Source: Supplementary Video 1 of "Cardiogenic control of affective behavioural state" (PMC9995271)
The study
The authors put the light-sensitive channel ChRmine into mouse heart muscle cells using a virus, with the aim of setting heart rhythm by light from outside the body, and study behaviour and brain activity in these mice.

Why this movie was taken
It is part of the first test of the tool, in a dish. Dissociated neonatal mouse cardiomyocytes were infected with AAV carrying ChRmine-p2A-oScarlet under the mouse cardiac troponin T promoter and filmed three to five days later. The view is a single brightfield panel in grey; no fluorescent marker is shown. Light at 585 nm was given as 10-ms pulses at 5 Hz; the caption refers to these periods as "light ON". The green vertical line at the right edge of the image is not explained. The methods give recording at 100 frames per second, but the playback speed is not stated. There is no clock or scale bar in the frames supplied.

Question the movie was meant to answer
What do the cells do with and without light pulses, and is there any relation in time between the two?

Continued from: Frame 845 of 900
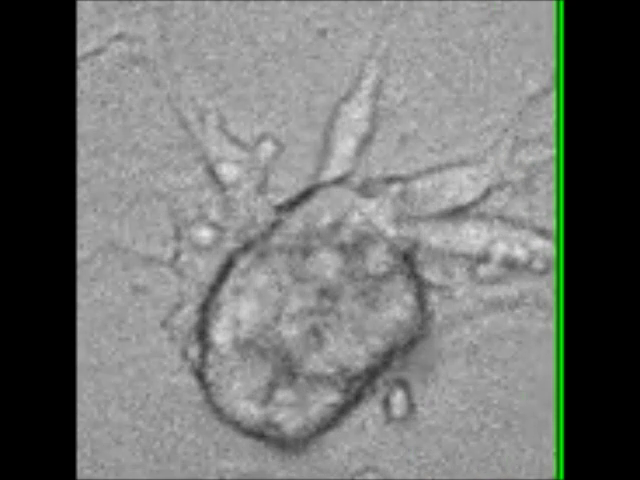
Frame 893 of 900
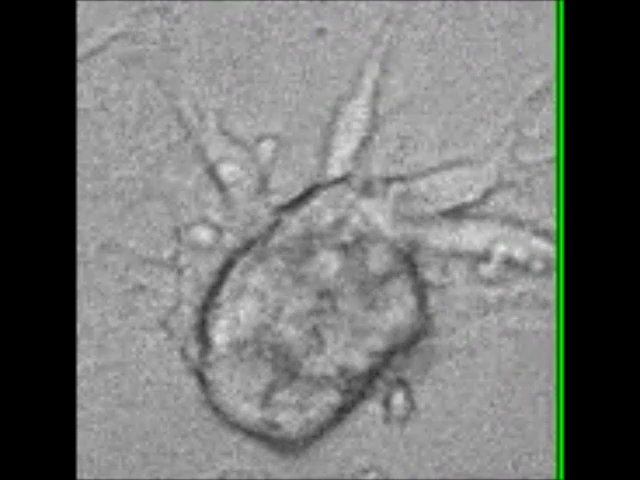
The heart muscle clump stays in diastole through the whole interval as the movie nears its end. From 845 to now, with no light label, it makes no beat: its lower tip keeps its resting position, the upper spindle cell stays long and slim, and the flanking cells are not drawn inward. The crisper granules come without shortening, so they probably reflect image clarity.

The pause since the beat near 832 is now about 60 frames, longer than any interval before light. The short wait before that beat was therefore not a lasting return to the earlier pace. The myocytes are probably below threshold, with calcium low and ChRmine closed. The full resting length also suggests that neither the stimulated period nor the later spontaneous beats left residual tension.

Overall, the evidence favours slow, irregular spontaneous beating that light can override with a faster rhythm. One-to-one capture remains inferred because individual flashes are not visible.

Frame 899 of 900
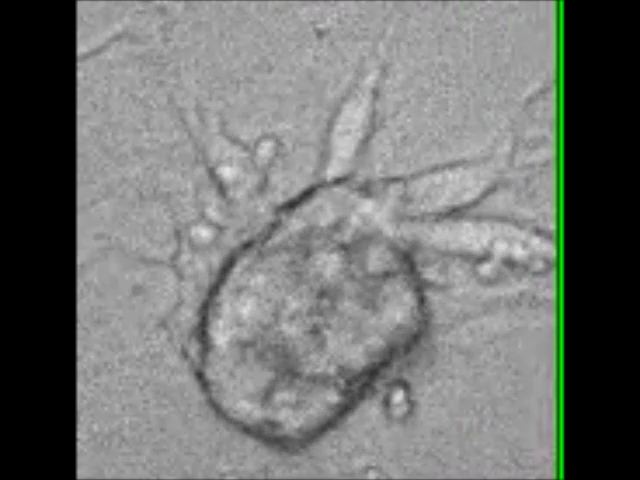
The heart muscle clump fires one more twitch without a light label, its fourth since the light ended. It is at rest at 893. By 895 the lower tip has risen, the upper spindle cell is shorter and broader, and the upper margin forms a sharper arc, while the loose cell beside it hardly moves. About three-quarters of the length is back by 897, and by 899 the clump is almost at rest.

Probably a spontaneous action potential spread through coupled myocytes, and calcium was then cleared quickly. The beat comes about 63 frames after the one near 832, roughly two seconds at the guessed 30 frames per second, with no beat between them. Waits after light have therefore been about 108, 94, 33 and 63 frames, compared with 14 to 52 before it.

The clump's own pacemaking survives but is sparse and irregular, and its contraction and relaxation look normal. Light sets a much faster, even rhythm while it lasts; exact capture of each pulse remains inferred.

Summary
The clump is probably a coupled group of heart muscle cells with its own pacemaking, and light can impose a faster rhythm. Each beat probably begins when some myocytes reach threshold, spontaneously or through ChRmine current. Gap junctions would then spread the action potential, calcium would drive shortening, and its removal would allow relaxation.

Before light, the clump twitches 12 times in about 300 frames, irregularly, at intervals of 14 to 52 frames (mean about 25), and shortens by up to about 6% of its length. From 303 to 597 it beats every six frames, 50 times, without a skipped beat. Its resting edge moves inward meanwhile, by about 2% of its length. Beating then stops, the edge recovers slowly, and four twitches follow near 705, 799, 832 and 895. If playback is 30 frames per second (inferred), this is 10 s before, during and after light.

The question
Without pulses the clump beats slowly and irregularly; with pulses it beats fast and evenly, and it returns to sparse beats afterwards. The movie answers this clearly for light periods: fast beating is confined to 303–597, and the label slides in shortly before it (in place by about 297) and leaves as it ends (gone by 601). It answers only partly for individual pulses. A six-frame rhythm equals 5 Hz at 30 frames per second, and no beat is missing, which suggests one twitch per pulse. But playback speed is inferred, flashes are not visible, and the sliding label is not an exact marker of light, so delay cannot be measured. A single clump at one frequency, without a ChRmine-free control, also cannot prove that ChRmine is responsible.

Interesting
1. The clump fails to relax fully between paced beats. Its resting edge moves inward by about a third of a twitch during light, and the rest length returns afterwards with a time constant of about 28 frames (roughly 1 s), whereas an unlit twitch is largely over within about four to six frames. The shift remains after allowing for slow sideways drift of the field. Diastolic calcium may accumulate, relaxation may be too slow for 5 Hz, or slow ChRmine closing (PMC9385719) may leave some depolarisation between flashes. I am confident of the shift, not the cause. Calcium imaging across frequencies, with and without SERCA inhibition, and electrical pacing as comparison would separate these.

2. Pacemaking pauses for about 108 frames after light, twice the longest interval before it, and the next interval is still about 94. This resembles overdrive suppression, known in other heart preparations and presumably due to hyperpolarisation (PMC4332283), possibly through sodium-potassium pump current. Confidence is moderate at best, because beats were already spacing out before light and the slowing outlasts the first recovery beat. Varying pacing duration, matched unlit recordings and low-dose ouabain would test it.

3. The upper spindle cell shortens and broadens slightly with the clump, with and without light, so it may be an electrically coupled myocyte rather than a passively stretched fibroblast. Its base is also carried sideways by the clump, so part of the change could be passive. Confidence is low. Troponin and connexin-43 staining, voltage imaging and gap-junction block would test it.

